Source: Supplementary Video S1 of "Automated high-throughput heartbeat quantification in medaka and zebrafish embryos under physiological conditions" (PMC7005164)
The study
The authors film unhatched, non-anaesthetised, randomly oriented medaka and zebrafish embryos in microtiter plates and use their HeartBeat software to measure heart rate and rhythm, across development, at different temperatures and in the presence of drugs.

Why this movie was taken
It belongs to the compound test, in which embryos were incubated for up to 2 h in terfenadine or nifedipine and filmed every 30 min. It shows one medaka embryo (Oryzias latipes; the drug experiment used embryos of about 102-104 hours post fertilization) inside its transparent chorion, in 100 µM terfenadine. Single bright-field view, 4x objective, no fluorescent marker; grey values show transmitted light only. The fish heart has two chambers, an atrium and a ventricle. 130 frames; the paper's standard recording is about 10 s at 13 frames per second in one focal plane, but the rate of this file and the time since drug addition are not stated. No clock, labels or scale bar.

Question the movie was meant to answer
What are the rate and rhythm of the heartbeat in a medaka embryo exposed to terfenadine?

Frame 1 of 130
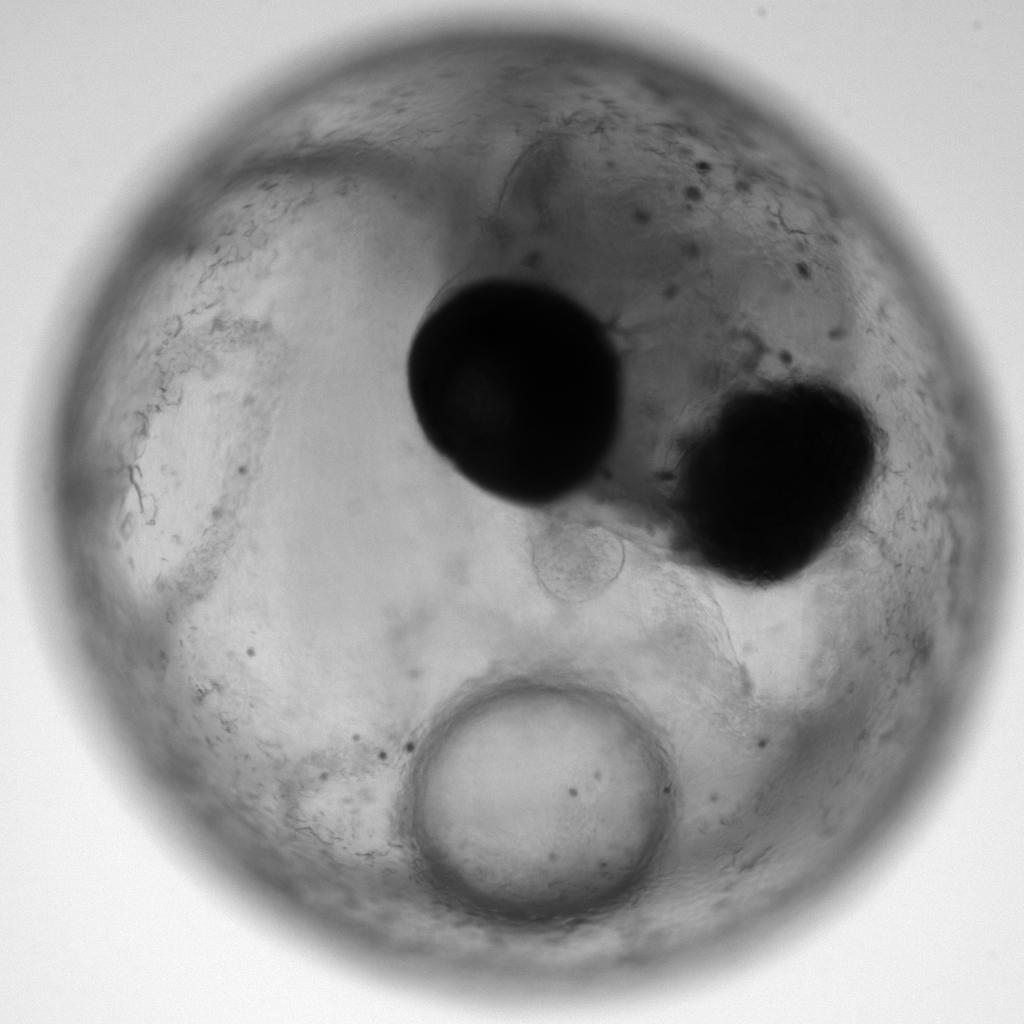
This medaka embryo carries its heart under the head, where it pumps blood to the body and across the yolk. The two heavily pigmented eyes bracket the head, and the large sphere farther down is the yolk's oil droplet. Just below the head, between the eyes, a rounded, thin-walled chamber is probably the ventricle. The fainter membrane running from there across the yolk probably includes the atrium and inflow tract, though the boundary is not clear in this view.

Normally, pacemaker cells at the inflow end start each beat. The atrium contracts, conduction slows at the atrioventricular canal while the ventricle fills, and the ventricle then contracts, giving one ventricular beat per atrial beat. Terfenadine is known to block the ERG (hERG-type) potassium channels that repolarise heart muscle. Longer action potentials leave the ventricle refractory for longer, and in zebrafish such drugs slow the heart and can cause 2:1 atrioventricular block, where every second atrial beat fails to reach the ventricle. The test is whether this embryo's chambers keep a regular 1:1 rhythm.

For now, the ventricle's smooth, rounded outline suggests it is relaxed and at least partly filled, but one frame cannot fix the phase of the beat or reveal any drug effect.

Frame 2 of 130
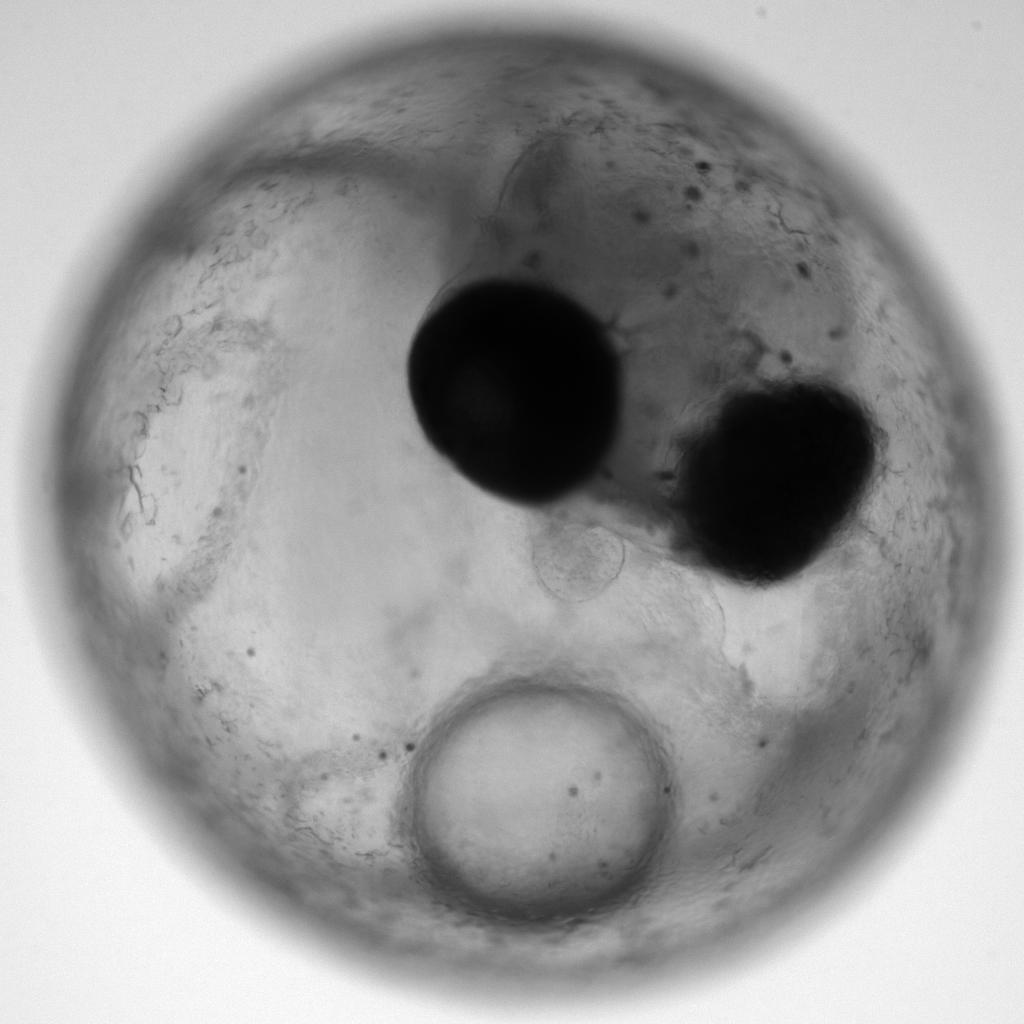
The atrium is moving while the ventricle stays still, so the heart is active and its two chambers are in different phases. The thin wall running from under the head toward the yolk was nearly straight. Its part nearer the head now bows outward, while the part farther out is drawn in to a shallow notch beside the small dark patch. This supports the earlier guess that this membrane includes the atrium and inflow tract.

If the far end is the inflow end, the pattern fits an atrial contraction that starts near the pacemaker cells and pushes blood toward the ventricle. Passive filling could also reshape such a soft wall, so later frames must settle the direction.

The ventricle keeps the same rounded outline, as expected if it is still relaxed, either waiting for the delayed impulse or still refractory. Whether it contracts next will show if this atrial movement is conducted. One step cannot give a rate or show a terfenadine effect.

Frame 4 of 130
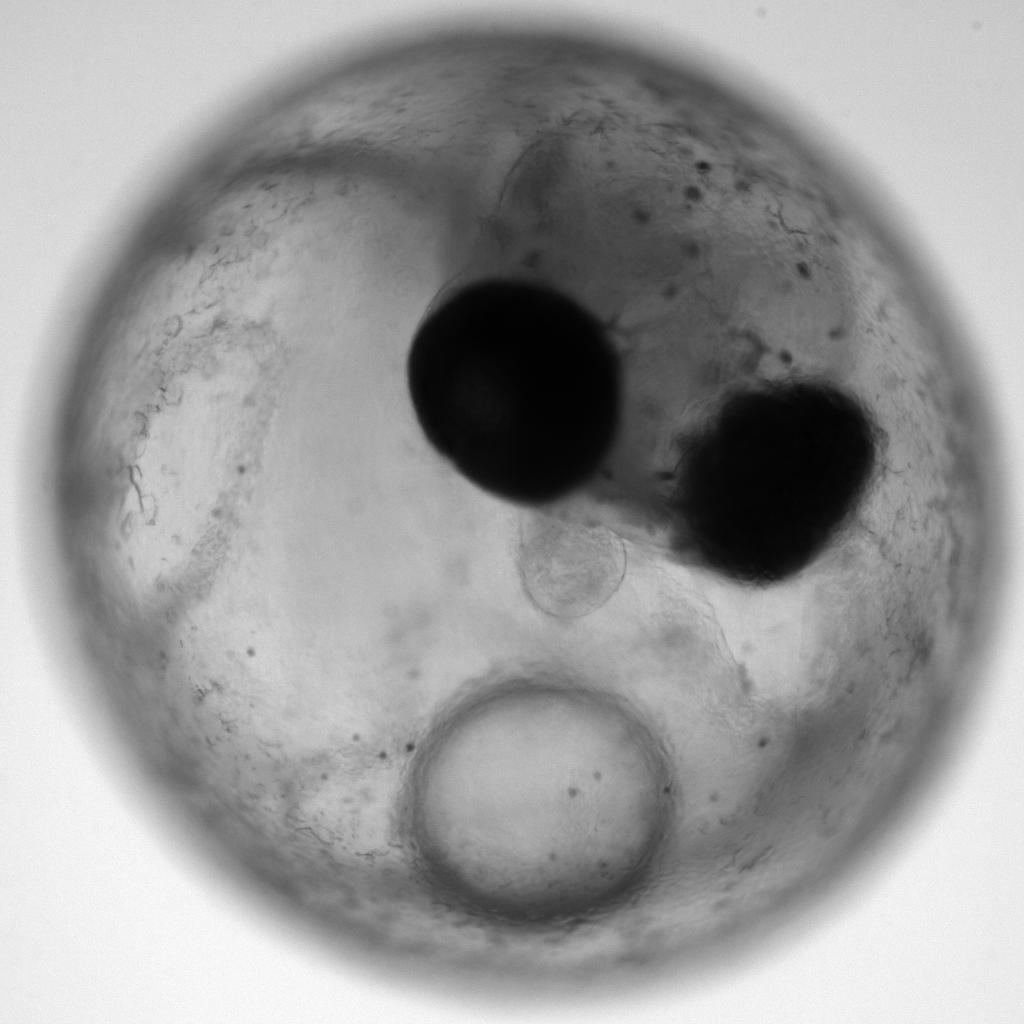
The atrium is emptying and the ventricle is filling, so blood is moving forward through the atrioventricular canal. The atrial wall that had bowed outward pulls in and straightens, and a second edge, probably the atrium's opposite side, appears closer to it midway. Over the same two steps the ventricle swells steadily, becoming about one-sixth wider and reaching farther toward the oil droplet. One chamber shrinking as the other grows fits atrial contraction filling a relaxed ventricle better than the heart simply shifting through the focal plane.

The outward bow in frame 2 was therefore a full atrium just starting to contract. The ventricle was already rounded at that point, so the atrium is probably adding to blood it already held rather than filling an empty chamber.

The ventricle has not yet contracted. At the standard 13 frames per second this interval is only about 0.15 s, so the pause could be normal atrioventricular delay. Whether the filled ventricle now ejects will show if this impulse is conducted; terfenadine block cannot yet be judged.

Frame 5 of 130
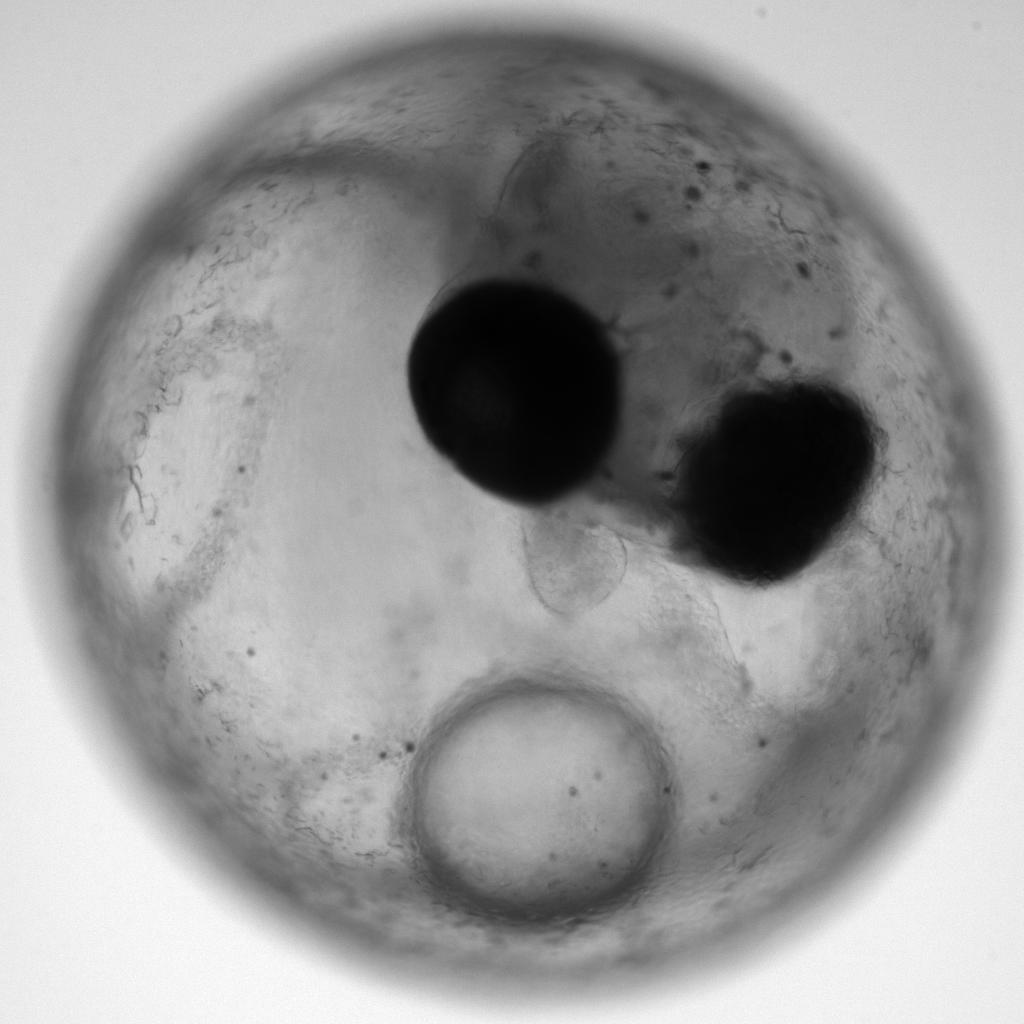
The ventricle is probably starting to contract, so this atrial beat appears to have been conducted. Its round, filled outline becomes tapered in a single frame: the wall farther from the atrium flattens inward and the free end narrows to a blunt point, while the wall facing the atrium hardly moves. A chamber still filling should become rounder, so this lopsided tightening fits early systole, with calcium entry shortening some of the muscle before the rest. Passive twisting of the heart remains possible until the whole chamber shrinks.

The atrium's outer wall bows slightly outward near the head, which may be the start of relaxation and refilling, but the shift is small.

At the standard 13 frames per second, the ventricle follows the atrial contraction by roughly 0.2 s. This weakens the idea that this particular beat was blocked, but 2:1 block would still conduct every other beat, so the next atrial contraction is the real test of terfenadine's effect.

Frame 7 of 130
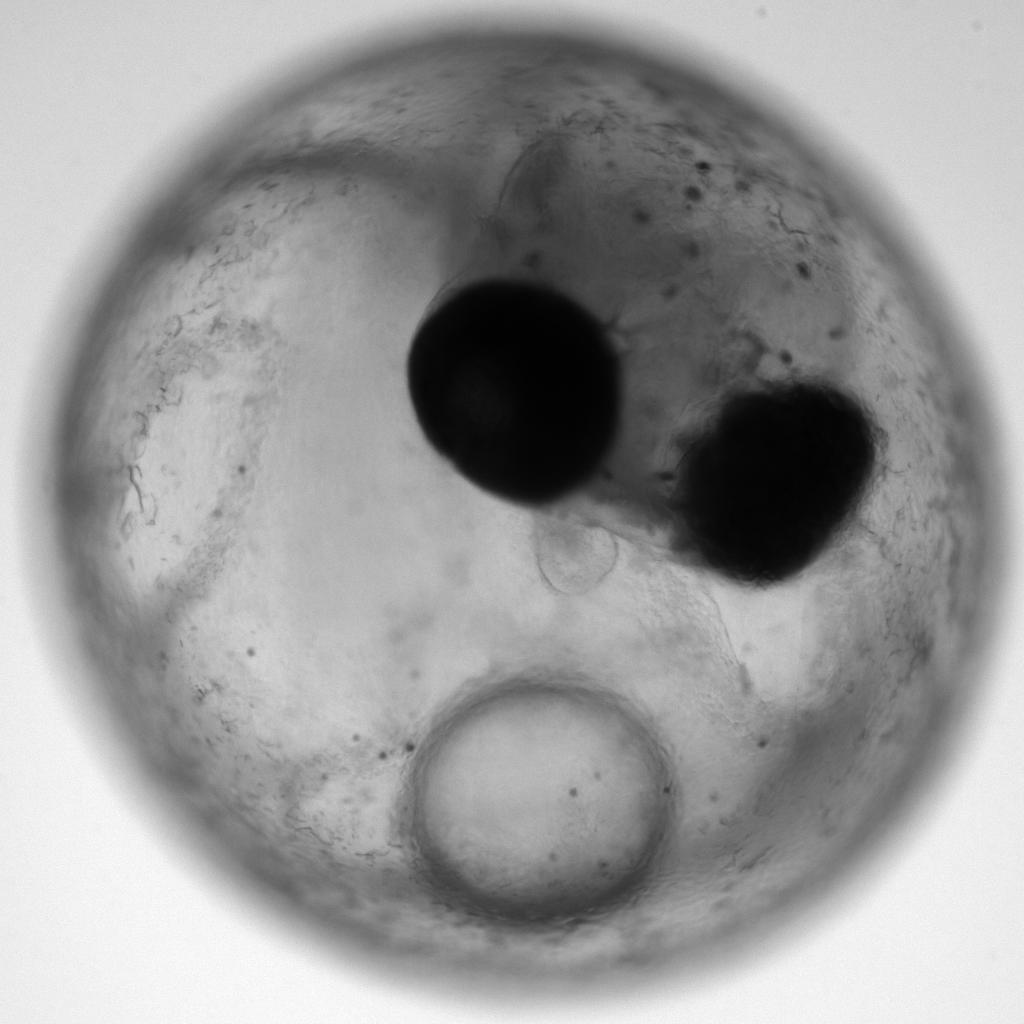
The ventricle is ejecting, so the impulse from the preceding atrial beat did reach it and produced a strong contraction. The chamber loses about a fifth of its width and a similar share of its length in two steps. Both side walls move inward and the free end pulls up toward the head, rounding off as it shrinks. Inward movement on all sides makes the passive twisting considered in frame 5 unlikely.

The ventricle's interior darkens near its base in frame 6 and lightens by frame 7. This may be blood packed toward the outflow and then expelled, though overlapping, thickened wall could look similar. The atrium's outer wall stays gently bowed beside grainy material, probably blood cells, which fits a relaxed atrium beginning to refill, but the change is slight.

At 13 frames per second, the ventricle has now been shortening for about 0.2 s, counted from its fullest point at frame 4, and nothing yet shows that it has finished. Terfenadine's expected effect lies in repolarisation, so how soon the ventricle relaxes and whether it answers the next atrial beat matter more than this contraction.

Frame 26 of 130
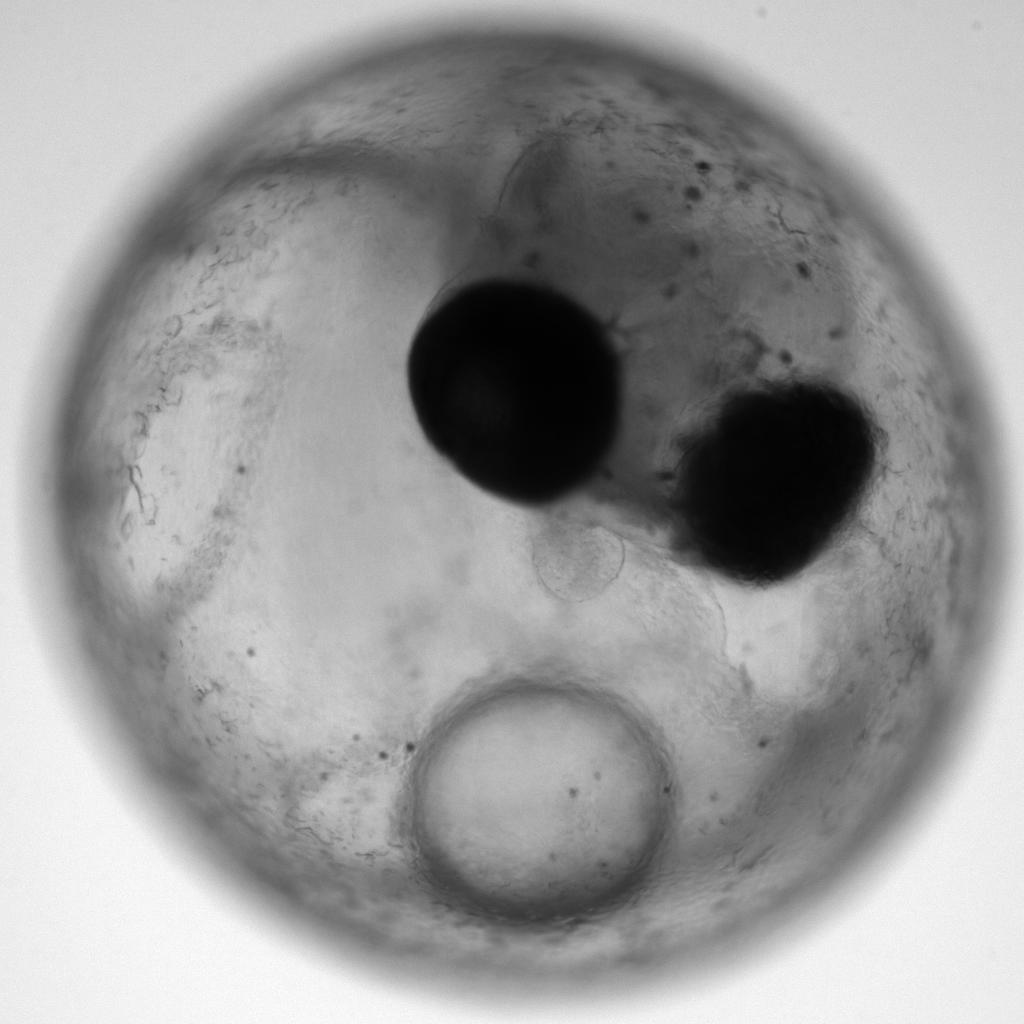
The ventricle answers only every second atrial beat, the first direct sign of atrioventricular block in this movie. The ventricle finishes emptying at frame 8, at about 70% of its filled width. The atrium contracts at 9 and by 10 has widened the ventricle by about a quarter, yet the ventricle holds this blood through 14. The next atrial beat, at 15, adds more, and this one is answered: the ventricle is widest at 16, tapers at 17 and is small again by 20. The atrium contracts once more at 21, and the ventricle refills and again stays full and grainy with retained blood cells, while the atrium's bowed, notched wall returns at 26. An ejection lasts about four frames, so one could hardly be missed.

The ventricle was probably still refractory when the unanswered impulses arrived, as expected if terfenadine's ERG block prolongs its action potential. In zebrafish embryonic hearts, terfenadine lengthened the action potential until only every other stimulus was answered (PMC7844309). Slowed conduction at the canal, from effects on sodium or calcium channels, could look the same.

Six frames per atrial beat is about 130 per minute at 13 frames per second, and twelve per ventricular beat about 65. The ventricle at frames 1-2 has the width of one holding blood after an unanswered beat, so the movie probably opened in that phase.

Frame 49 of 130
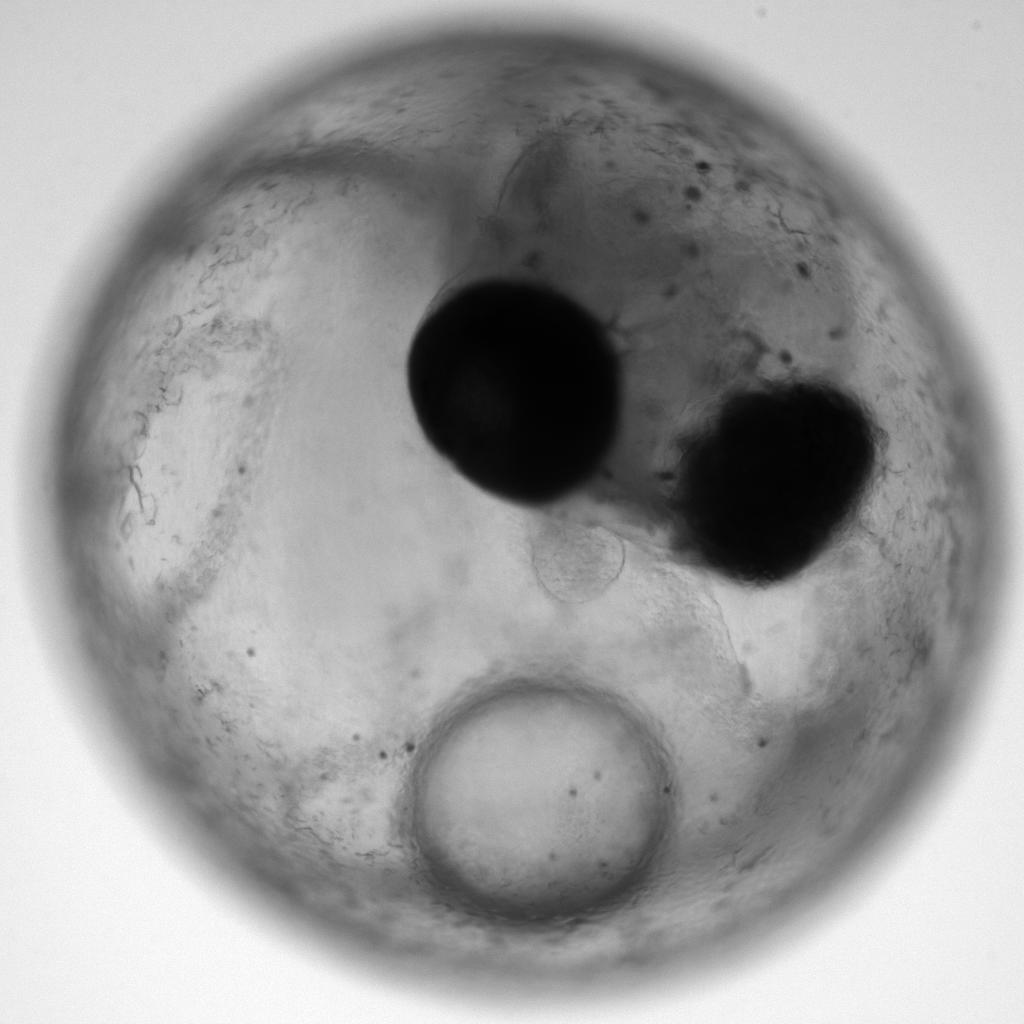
The heart repeats the same two-step cycle, so the dropped ventricular response is a stable rhythm, not a single miss. The atrial beats at 27 and 39 are each answered, with the ventricle widest at 28 and 40 and emptied by 32 and 44. Those at 33 and 45 are not. At 45 the atrium draws in abruptly, its far part narrowing while the part nearer the head bulges, against a ventricle that has only just emptied. By 46 the ventricle has filled with grainy blood, and it stays full through 49 while the atrium refills. A conducted beat starts ejection two to three frames after the atrium moves, so that window has passed.

Answered and unanswered beats alternate without exception here, which is 2:1 block: at 13 frames per second, about 130 atrial but only 65 ventricular beats per minute.

The ventricle is relaxed enough to fill yet is not excited. Late repolarisation after ERG block could explain this, but so could conduction failing at the canal, and mechanical motion cannot separate them.

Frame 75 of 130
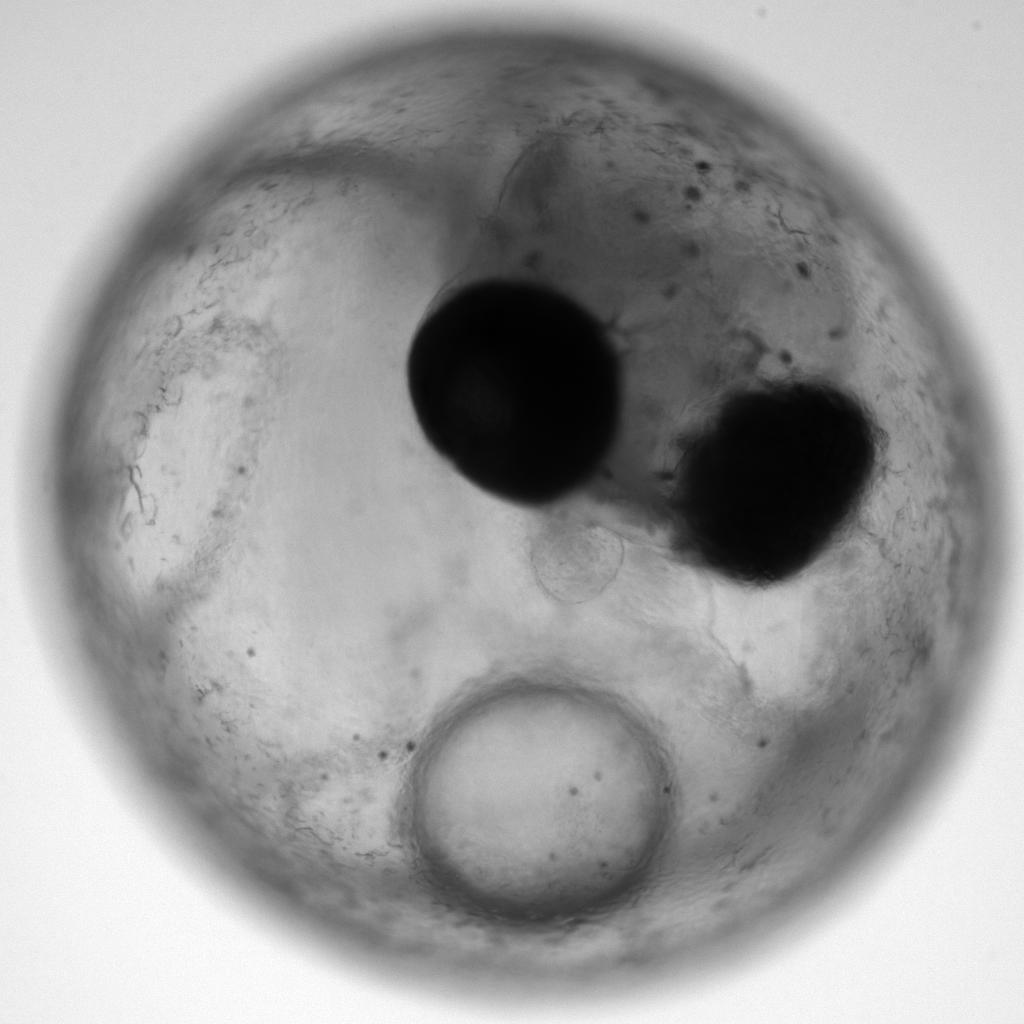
The heart goes through two more full cycles of the same alternation, strengthening the case for stable 2:1 block. The ventricle ejects after the atrial beats at 51 and 63, being widest at 52 and 64 and emptied by 56 and 68. It does not eject after those at 57 and 69. At 69 the atrium draws in while the ventricle is still small. By 70 the ventricle is full of grainy blood, and it stays full through 74 while the atrium's outer wall bows out again. At 75 the atrium contracts once more, against a ventricle still holding that blood.

Atrial beats stay six frames apart whether or not they are answered, so the pacemaker is regular and the fault lies downstream, at the canal or in the ventricle. The ventricle's held width barely changes between 70 and 74, which means almost all its filling comes from the atrial stroke and little from passive inflow.

The contraction at 75 falls where an answered beat is due, though its ejection is not yet visible. Longer recovery between conducted impulses probably lets the ventricle or canal respond to every second beat. Without a pre-drug recording, terfenadine's role remains an inference.

